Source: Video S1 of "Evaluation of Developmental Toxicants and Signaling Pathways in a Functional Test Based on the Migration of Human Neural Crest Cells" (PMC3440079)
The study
The authors make neural crest (NC) cells from human embryonic stem cells (H9 line or its Dll1-GFP reporter version; the caption does not say which), freeze them in batches, and use the thawed cells in a scratch assay to test chemicals and signalling inhibitors. A confluent layer is scratched with a 20-µL pipette tip to leave a cell-free gap, and the cells are followed for 48 h.

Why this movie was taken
It is the untreated control, made for comparison with NC cells given a test protein. The frames are a single greyscale transmitted-light view, with no visible fluorescent colour, clock or scale bar. Filming began right after scratching; in the first frame the cell layer is at the right and the cell-free area is to its left. The whole movie covers 48 h of real time (577 frames). The pixel size is not given.

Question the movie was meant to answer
How do untreated NC cells behave beside a fresh scratch over 48 h, singly and as a group?

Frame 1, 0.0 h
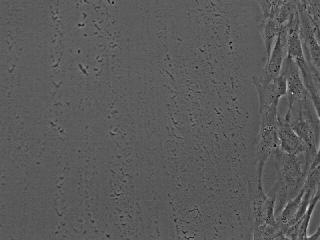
These are human neural crest cells made from embryonic stem cells. In the embryo, neural crest cells leave the dorsal neural tube by an epithelial-to-mesenchymal transition and migrate to form peripheral neurons, glia, pigment cells and facial skeleton. From other work, each cell crawls by pushing out an actin-driven lamellipodium under Rac control, gripping the matrix through integrins, and pulling its rear forward with Rho-driven myosin contraction. Contacts between neighbours, including N-cadherin contacts, can suppress protrusion on the touching side, so cells with a free edge tend to head into open space. The scratch supplies that free edge, and this untreated control shows how far the cells' own motility carries them.

At the start, the cells form a loosely knit mesenchymal layer rather than a sealed epithelium: they are spindle-shaped or flattened, with granular cytoplasm, and they overlap and leave openings between them. Many at the margin lie roughly along the cut, and their outer border is smooth, with no broad protrusion clearly reaching into the gap, so they have probably not yet polarized toward it. The gap holds no cells, only streaks of specks parallel to the cut, probably matrix or cell remnants left by the tip. Any cell seen there later would most likely have migrated in.

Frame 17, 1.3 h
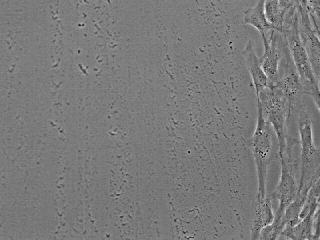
The margin cells are starting to polarize toward the free space, mostly by extending protrusions while their bodies lag behind. Within about half an hour, one margin cell pushes a tapered process into the gap, which broadens into a fan by 1.3 h. Its neighbour sends out a thin, pointed process that slants along the cut, with granular cytoplasm now filling its base. Actin assembly at the uncontacted side probably drives both. The smooth, inward-curving edges between these tips suggest cortical tension strung between adhesion points.

Not every attempt lasts: the granular cell farther along the margin puts out a short point at 0.2 to 0.7 h, then largely draws it back, while its body barely advances. Such trial and retraction would fit a protrusion that failed to anchor firmly.

Behind the margin, cells slide and lengthen, closing some openings and widening others, so motility is not confined to the edge. No cell has yet detached into the gap.

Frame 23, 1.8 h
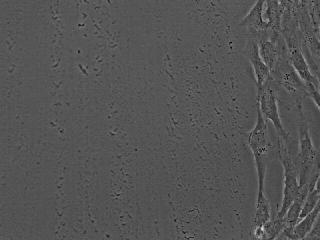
The margin cells are still anchoring and stretching rather than leaving the layer. The granular cell that earlier drew back its point pushes out another at about 1.4 h. This time its body follows slightly, bulging into the gap while its lower end thins to a taut strand still joined to the next cell. New adhesions are probably holding at the front while the rear contacts resist, so the cell elongates under its own myosin pull.

The fan-shaped margin cell keeps its foothold, now drawn to a sharper point. The curved recess between it and its slanting neighbour becomes indistinct, probably because a thin lamella spreads there.

Just behind the edge, another granular cell narrows from a broad body into a spindle, and the space beside it opens, which suggests local contraction or repositioning. At the far end of the margin, part of a cell turns compact and bright from about 1.5 h; retraction, early mitotic rounding or damage could each explain it. No cell has broken free.

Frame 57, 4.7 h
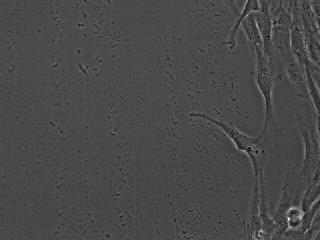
The granular margin cell now commits to the gap: the protrusion leads and its body follows later. By 2.3 h it pushes out a process with a ruffled tip, which keeps lengthening until about 4.2 h, while the body shifts mainly after 3 h and elongates along the new axis. This persistence, unlike its earlier retractions, suggests that adhesions at the front are holding and the cell has a stable leading end. It still trails strands to cells above and below, so probably rear adhesion, not lack of protrusion, limits its escape.

Its upper neighbour shows such a rear connection giving way. The tail it extends behind the margin thins to a beaded thread, loses its far anchorage between 3.8 and 4.2 h, and is largely drawn in by 4.7 h, as expected under myosin tension. The fan-shaped margin cell also draws out a long process with a spread tip.

Behind the margin, a cell is dividing: it rounds around dark, condensed material by 4.3 to 4.5 h, and a furrow gives it a two-lobed outline at 4.7 h. The earlier bright body persists for hours without visible daughters, which weakens mitosis as its explanation.

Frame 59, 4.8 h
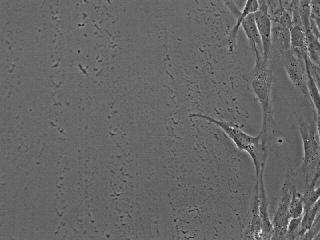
The dividing cell behind the margin completes cytokinesis and its daughters respread. The two lobes separate into touching spheres, which are then replaced by two flattened, granular bodies lying end to end with a border between them, as expected when daughters re-form adhesions. The flattening is surprisingly quick, and other cells also change about twice as much as usual at that step, so more time may have passed than the label shows. Proliferation may therefore add cells behind the edge alongside migration.

The granular margin cell stays put, with its leading tip and rear strands unchanged, consistent with a balance between front grip and rear anchorage. A dark granule that lay on its gap side passes its rear and moves on into the open space behind, independently of the cell's own movements, so it is probably loose debris rather than cell cargo. Its upper neighbour bulges toward the gap, probably a new protrusion, while the fan-shaped cell's spread tip narrows, suggesting partial retraction.

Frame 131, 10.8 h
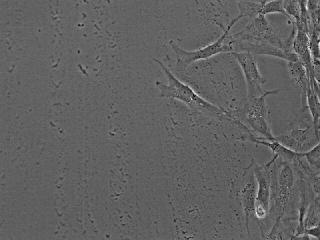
The margin cells now move from reaching to true migration, with bodies following their protrusions. After little advance by 5.8 h, the granular leader straightens into a spindle and moves roughly a body length into the gap by 10.8 h. About three-quarters of that advance comes before the taut bridge from below lets go at 8.6 to 8.8 h, and the cell does not speed up afterwards, so this rear anchorage stretched it without blocking it. Its front splits into two prongs by 10.8 h, probably competing protrusions, while a long tail still reaches cells behind.

The fan-shaped margin cell is probably the second to enter: after 5.8 h a body follows its long process into the gap, broadens at the front and keeps rear contacts. Other cells stretch thin processes across openings behind, so the advance is a loose, branching network rather than a sheet. The leader's upper neighbour instead slides along the cut, so a free edge alone does not set direction.

Behind the margin another cell divides: it rounds by 7.0 h around a dark bar, almost certainly a metaphase plate, becomes two spheres at 7.4 h, and both daughters are flat and elongated by 7.6 h. The bright body persists on a lower spindle cell, favouring damage or attached debris over mitosis.

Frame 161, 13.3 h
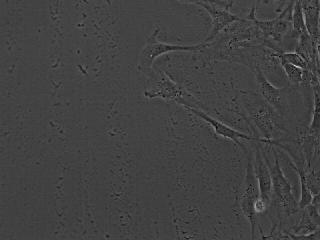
The advance now becomes more chain-like, with one cell overtaking and another following. The granular leader nearly stalls: it holds its two prongs until about 12.5 h, then largely draws in the upper one, leaving a broad, ragged front with the lower tip in place. One protrusion has probably won the competition for actin and adhesion, with little gain in distance so far. The second cell instead loses its fork by about 12.1 h, narrows to a spindle, and travels roughly a body length to draw level with or just past the leader. By 13.3 h its front spreads into a thin fan, probably a new lamellipodium.

From about 12.1 h, a spindle cell near the base of the leader's tail slides along that tail into the gap. It may be using the tail, or matrix the leader left, as a guide; being pulled through contact is also possible.

Behind them, a granular cell sends a process into the internal opening and then shifts its body that way, away from the scratch. This suggests cells respond to local free space, not to the scratch alone.

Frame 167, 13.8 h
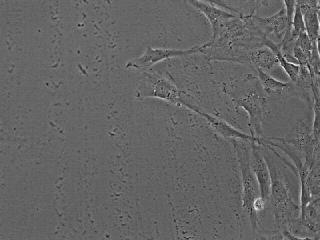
The second cell now settles a contest within its own front. Its fan splits into two prongs by about 13.6 h; the upper one then shortens to a blunt corner, while the lower keeps its dark tip and reaches farther into the gap. The front narrows around this survivor, as expected if adhesion and actin assembly concentrate there while Rho-driven contraction clears the rest. The leader's tip gains only slightly and its body hardly moves. The follower also pauses on the leader's tail, so being steadily pulled through contact looks less likely.

Behind them, cells start turning toward the scratch. One granular cell shifts its body that way after 13.5 h, with faint ruffles ahead and its rear drawn into a taut, curved tail. Another spreads out beside the crowded cells, where a long, thin process points toward the gap. Moving into internal openings may thus also feed the advance, although local free space could still be the cue.

From about 13.7 h a thin process also reaches into the gap from its far side, the first sign of a cell that did not come from this margin.

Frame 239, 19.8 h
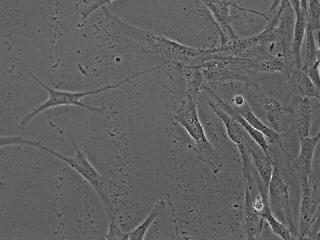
The lead changes hands: the second cell breaks away almost as a single cell, while the former leader turns back. By about 14.8 h their fronts converge and probably touch. The second cell keeps going at a fairly steady pace, advancing several cell widths by 19.8 h and trailing a long tail that thins to a thread. By then it is star-shaped, with processes competing in several directions, as might follow the loss of a dominant front. The old leader instead draws in its front, moves back toward the layer, then extends down along the cut. This fits contact inhibition of locomotion, though recoil from weak adhesion is possible.

The cell whose process first appeared at the gap's far side brings its body into the gap and heads toward the layer; others enter from beyond the view. Gap closure therefore has several sources, probably including the opposite edge. Behind the front, a granular cell stretches a long process into the gap after 17.8 h. A small round body crosses the gap from 16.8 h and ends over the spindles without changing shape, so it is probably a loose cell or debris, not mitosis.

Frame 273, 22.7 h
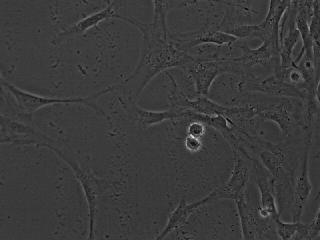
The former leader stops migrating and divides, so proliferation now adds cells in the gap itself. It is still stretched down along the cut at 21.2 h, then loses its long process, becomes compact and angular by 22.2 h, and is a sphere with a dark bar, almost certainly a metaphase plate, at 22.4 to 22.5 h. By 22.7 h it is two bright, touching spheres. That is mitotic rounding, when integrin adhesions are dismantled and the cortex stiffens, followed by cytokinesis.

Beside it, spindle cells swing from lying along the cut to reaching into the gap after 21.2 h. One drags a thin tail that shortens to a bright knob between 22.2 and 22.7 h, probably as its rear adhesion lets go. Lower down, a cell already in the gap turns, meets the margin by about 21.8 h and loses its link to the arched cell, so contacts are exchanged as a bridge forms. The second cell moves farther away until about 22.0 h, then stops among cells entering from the far side and becomes a spindle with a forked process still reaching toward the layer. A separate spindle cell enters the gap from the upper margin. The loose rounded body drifts back over the layer, supporting debris.

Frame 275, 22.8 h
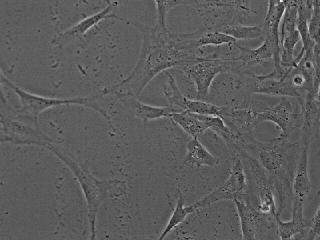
The two daughters of the former leader return quickly to an adherent, motile shape. They first become angular wedges joined by a bright, narrow neck, then flatten and darken into granular cells that meet at a fine point, probably a remaining intercellular bridge, although simple contact would look similar. Cortical relaxation and renewed integrin adhesion would allow this spreading. The daughters spread in opposite directions: one settles against the spindle cells, while the other fans into the open gap. In other cells, daughters often respread along adhesive retraction fibres left during rounding, and avoidance of the sister could add to this.

Across the gap, the arched cell widens toward the layer, probably with a thin lamella, while the second cell's forked process, still pointing toward the layer, thins further.

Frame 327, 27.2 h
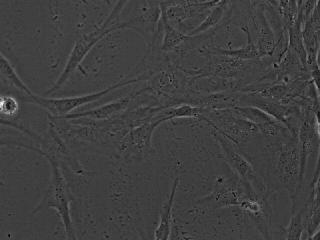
The cells now bridge the gap as a multicellular stream, while other cells still move independently. The second cell reverses: its body slides back along the process it left pointing toward the layer and meets spindle cells from the layer nearly end to end at about 23.2 to 24.0 h. The arched cell and others from the far side join from about 24.5 h, and more cells lengthen alongside, making a band of overlapping, roughly parallel bodies by 26.4 h. Tension between adhesions and contact guidance along neighbours probably align them. Contact therefore does not always send these cells apart, so contact inhibition seems to depend on context.

The daughter that fanned into the open gap draws into a spindle, loses touch with the band between 25.0 and 25.8 h, and moves along the cut. The upper spindle cell extends a tip that reaches the band by about 26.6 h.

Behind them, flattened cells cover the oval openings, mostly after 25.0 h, probably by spreading lamellae as well as shifting. At the far end of the bridge, a spread cell rounds at 26.6 to 26.7 h and shows a dark bar at 26.9 h that has split by 27.1 h, so it is dividing at the edge of the view.

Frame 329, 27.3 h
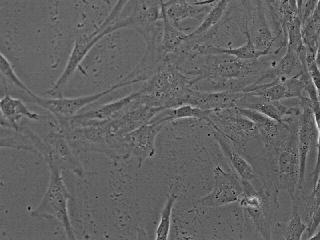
The dividing cell at the far end of the bridge yields at least one daughter, which is regaining adhesion. It enlarges into a darker, angular body, then loses its halo and sends a forked, ragged process toward the bridge, with shorter points elsewhere. Relaxation of the rounded cortex, with new actin protrusions gripping the matrix, would produce this. It resembles the earlier daughters' respreading; its sister is not seen and probably lies beyond the edge of the view. Whether the process will join the bridge is not yet clear.

The bridge itself holds its aligned form, suggesting that its adhesions and tension are roughly balanced. It is not inert: a cell on its concave side pushes a short foot with a dark tip into the free space, probably a new attempt at attachment. Below, a lone spindle cell replaces its thin point with a blunter, faintly fanned end, perhaps by partial retraction.

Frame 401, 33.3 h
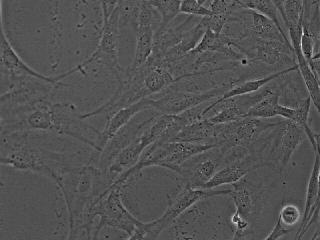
The cells turn the single bridge into a branching network while continuing to divide. Within about an hour, the ragged cell flattens into the bridge, so it rejoined its neighbours. The cell on the concave side then stretches from its foot into the free space. The lone spindle cell advances, meets cells near the bright body by about 29.7 h, and remains linked to them. These links enclose a rounded opening, whose smooth, inward-curving borders suggest contractile tension between adhesion sites. Other bridge cells swing oblique and spread thin, exposing nuclei, so coverage grows through spreading as well as advance.

Behind the front, a rounded cell shows a dark bar, almost certainly a metaphase plate, at 30.3 h. The chromatin parts by 30.5 h, two daughters lie side by side at 30.7 h, and they lengthen by 33.3 h. Another cell there narrows, rounds at about 33.1 h while a thin thread still ties it to its old foothold, and shows a similar plate at 33.3 h. The space around it opens as it rounds, so mitosis itself uncovers surface here.

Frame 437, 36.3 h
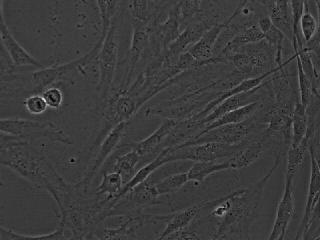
The cells keep dividing while the network between them is remodelled, so closure now draws on both migration and proliferation. The flat, lone cell on the far side of the bridge stays spread until about 35.5 h, draws in to a compact spindle by 35.7 h, then rounds up around a dark bar, almost certainly its metaphase plate, at 35.8 h while still holding one tail. By 36.2 h it has become two touching spheres, each with dark chromatin. Losing its spread lamella temporarily widens the bare space, so division costs coverage before it adds cells.

Two bridge cells divide as well. The lower rounds at 35.7 h, becomes two spheres at 35.9 h, and its daughters lie flattened end to end by 36.3 h. The other rounds at about 36.0 h, splits into two spheres at 36.2 h and is already losing its outline at 36.3 h. The earlier metaphase cell separates at 33.4 to 33.5 h into two spheres that become narrow, adherent cells by 33.8 h.

Meanwhile, the rounded opening below the bridge shrinks and closes by 34.8 h as bordering cells shift and spread across it. Above it, bridge cells become longer and more parallel, suggesting continued mutual alignment under tension.

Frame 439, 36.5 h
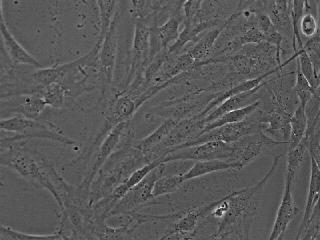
The lone cell on the far side of the bridge has completed its division, and both daughters are regaining adhesion. By 36.4 h the two spheres have lost their halos and flattened into granular, ragged-edged bodies joined at a bright, narrow neck. By 36.5 h they are thinner still but remain joined there, probably by a midbody or simple contact. Relaxation of the rounded cortex and renewed integrin-based spreading would explain this, and they begin to recover the coverage lost during rounding.

The second bridge cell's daughters flatten until their borders are hard to follow, which fits respreading into the surrounding layer, while the lower pair still lies end to end with a clear border between them. Nearby, a lower bridge cell becomes smoother and longer.

Among the spindles behind the front, an oval cell with a dark central bar becomes rounder, and its bar gives way to two dark masses at opposite ends with a pale centre between them. That is the pattern of anaphase, so this cell is dividing too, although its daughters have not yet separated.

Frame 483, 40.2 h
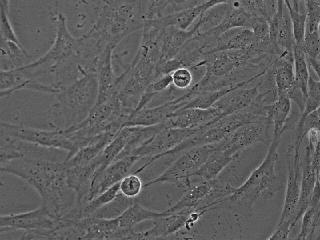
The bridge cells now divide within a nearly continuous layer, so proliferation fills the former gap from inside. A flat bridge cell with a conspicuous round nucleus stays spread until 38.3 h, rounds around a dark bar, almost certainly a metaphase plate, by 38.8 h, and becomes two touching spheres at 39.1 h. Its daughters are flat by 39.4 h, each with a round nucleus. By 40.2 h two more bridge cells have rounded around similar plates. Thin strands beside the lower one are probably retraction fibres or processes of neighbours, and neighbouring cells stay spread, so rounding opens little space.

Cells also reshape the remaining openings. Below the bridge they enclose a smooth oval by 38.9 h, and a granular cell then spreads into its far end. A cell body widens along the thin, curved process beside the original layer, while across the bridge another pushes a pointed process into the large opening.

The oval cell among the spindles completes its division: it is two spheres at 36.6 h, and the narrow daughters have lengthened along the spindles by 37.1 h.

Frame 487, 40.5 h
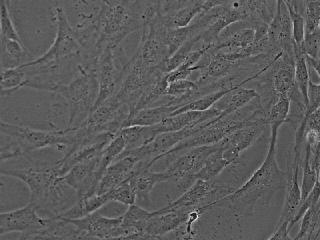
Both rounded bridge cells complete division and start respreading, confirming that their dark bars were metaphase plates. The upper cell goes first: it lengthens across its plate as the chromatin parts into two bars, the mark of anaphase, while the lower cell is still in metaphase. Cytokinesis then gives each a pair of daughters.

The lower plate tilts before anaphase, so its daughters separate roughly along the bridge, whereas the upper pair separates across it. In other cells, retraction fibres help orient the spindle; here the bridge's alignment evidently does not impose one division axis. A thin strand still meets the tip of one lower daughter as it becomes wedge-shaped, favouring a retraction fibre over a neighbour's process. The lower pair then flattens into the layer, probably through cortical relaxation and integrin-based spreading, while the upper pair becomes narrow and ragged, nearer the bridge's direction.

Beside the original layer, the curved cell's upper process narrows, probably under tension.

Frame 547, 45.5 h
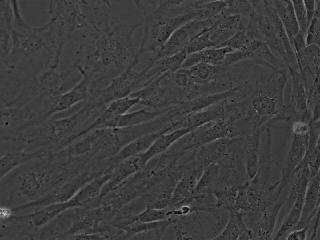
The cells now close most of the remaining bare space by flattening across it, with division still adding cells in the bridge and at its lower edge. The curved cell beside the original layer lets go of its upper foothold by 42.2 h, shortens, and becomes a broad, upright body within the opening. This supports the earlier idea that its narrowing process was under tension. A flat cell with granules ringing its nucleus stays spread between bridge and layer; its nucleus shifts toward the bridge, then back along the cut, so the cell body moves beneath a thin lamella without full polarization.

Nearby, a bridge spindle's tail becomes beaded, ends in a dark knob at 42.2 h, and is withdrawn by 43.0 h, probably by myosin contraction after rear adhesions fail.

The granular cell beside the bright debris rounds at 41.0 h, is replaced by two touching spheres at 41.3 h and has respread by about 41.5 h. An upper bridge cell does the same later: it rounds by 44.8 h, carries a dark plate at 45.1 h, and its daughters have flattened by 45.5 h. On the far side, thin cells cover most former openings by 45.5 h, though small gaps persist.

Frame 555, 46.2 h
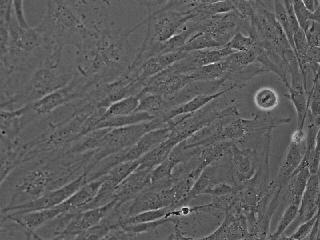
The flat, granule-ringed cell between bridge and layer enters mitosis and gives up its attachment in about half an hour. It is still spread at 45.6 h. By 45.8 h its granular centre enlarges and a distinct border gathers around it, and it soon becomes U-shaped, still held on one side, with condensed chromatin inside. By 46.1 h it is a bright-rimmed sphere, probably through adhesion disassembly and Rho-driven cortical stiffening. Its dark bar changes angle as the cell rounds, then holds an oblique one, as if the spindle rotates before settling in metaphase. No anaphase has begun by 46.2 h.

This cell covered much of the space alone, so its rounding reopens a bare patch, unlike rounding within the crowded bridge. Neighbours have not yet spread far into it, though a bridge spindle pointing toward it stands out more clearly, perhaps because an overlying lamella has gone. Closure by thin spreading is thus reversible until daughters or neighbours re-cover the surface.

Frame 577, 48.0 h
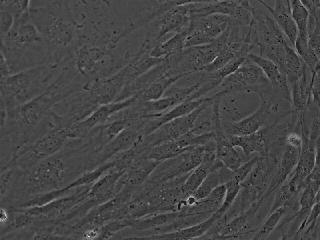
The flat cell that rounded up between bridge and layer divides, and its daughters help repair the patch its rounding exposed. Its chromatin starts to part at 46.5 h, and two touching spheres, each with dark chromatin, lie in its place at 46.6 to 46.7 h. By 46.8 h they are ragged, spiky bodies reaching toward both bridge and layer, as expected when the cortex relaxes and integrin adhesions re-form. By 47.1 h they have flattened and are hard to tell apart from a granular bridge cell that also pushes into the patch, so daughters and neighbours probably share the re-covering. A smooth, curved edge still borders a small oval at 48.0 h, either a last opening or a very thin lamella.

At the bridge's lower edge, a granular cell contracts at 46.8 h, becomes two touching spheres by 47.1 h and has respread by 47.4 h, another rapid division.

After 48 h, these untreated cells have largely covered the gap in view through individual migration, alignment into a stream, spreading and division, rather than as a cohesive sheet.

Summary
Neural crest cells close the scratch as loosely linked individuals. Each pushes out a protrusion, probably actin-driven, anchors it, then pulls its body and rear along. Margin cells mostly reach and retract at first; the leader's body follows clearly from about 5.8 h, and most of its advance to 10.8 h comes before a rear connection lets go at 8.6 to 8.8 h. At about 14.8 h two leaders converge: one moves on almost alone, while the other turns back and divides in the gap by 22.7 h. Cells also enter from the gap's far side, from about 13.7 h. The second leader reverses at about 22 h and meets cells from the layer end to end at 23.2 to 24.0 h; far-side cells join, forming a bridge of aligned, overlapping cells by 26.4 h. The bridge branches, and its cells spread thinly over the openings. Divisions occur throughout, at 4.8, 7.4 and 22.7 h and then repeatedly from 27.2 h; at least eighteen can be followed in view, most of them late, many with clear metaphase plates and daughters that flatten within about 10 to 20 minutes. Rounding can briefly uncover space, as at 46.2 h, before daughters and neighbours re-cover it. By 48.0 h cells cover most of the view.

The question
Singly, untreated cells extend, retract, turn, pause and divide; some migrate into the gap, while others slide along the cut or into local openings (1.3 to 24.2 h). As a group, they advance as a loose network, align into a stream and largely cover the gap by migration, spreading and division, not as a cohesive sheet (10.8, 27.2, 36.5 and 48.0 h). The movie answers this clearly for this field, but only partly for untreated cells in general: it is one view without scale, cells enter from outside it, and migration cannot be separated quantitatively from proliferation. It cannot show how the test protein changes this behaviour.

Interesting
1. Contact has different outcomes, even for one cell: the second leader parts from the first after converging (14.8 h), yet later turns back, meets layer cells end to end and aligns with them (23.2 to 26.4 h). Contact inhibition may depend on collision angle, crowding or N-cadherin, which polarizes Rac in neural crest cells elsewhere (PMC2913244). I am moderately sure of the contrast, but unsure of its cause. Track many collisions with labelled membranes, with and without N-cadherin blockade.

2. A spindle cell slides into the gap along the leader's tail (12.1 to 13.3 h), and the second leader later slides back along its own process (22.0 to 24.2 h). Existing processes, or matrix left behind, may guide bodies. Confidence is low, from two examples. Label membranes and fibronectin, then cut the process by laser and see whether the cell stops.

3. Division has opposing effects on closure: rounding of isolated spread cells uncovers space (33.3, 35.8 and 46.2 h), while rounding in the crowded bridge opens little (40.2 h). Local crowding may therefore set the temporary cost. I am fairly confident of the pattern, from few cells. Measure covered area around each mitosis using nuclear and membrane reporters, and compare closure with proliferation blocked.

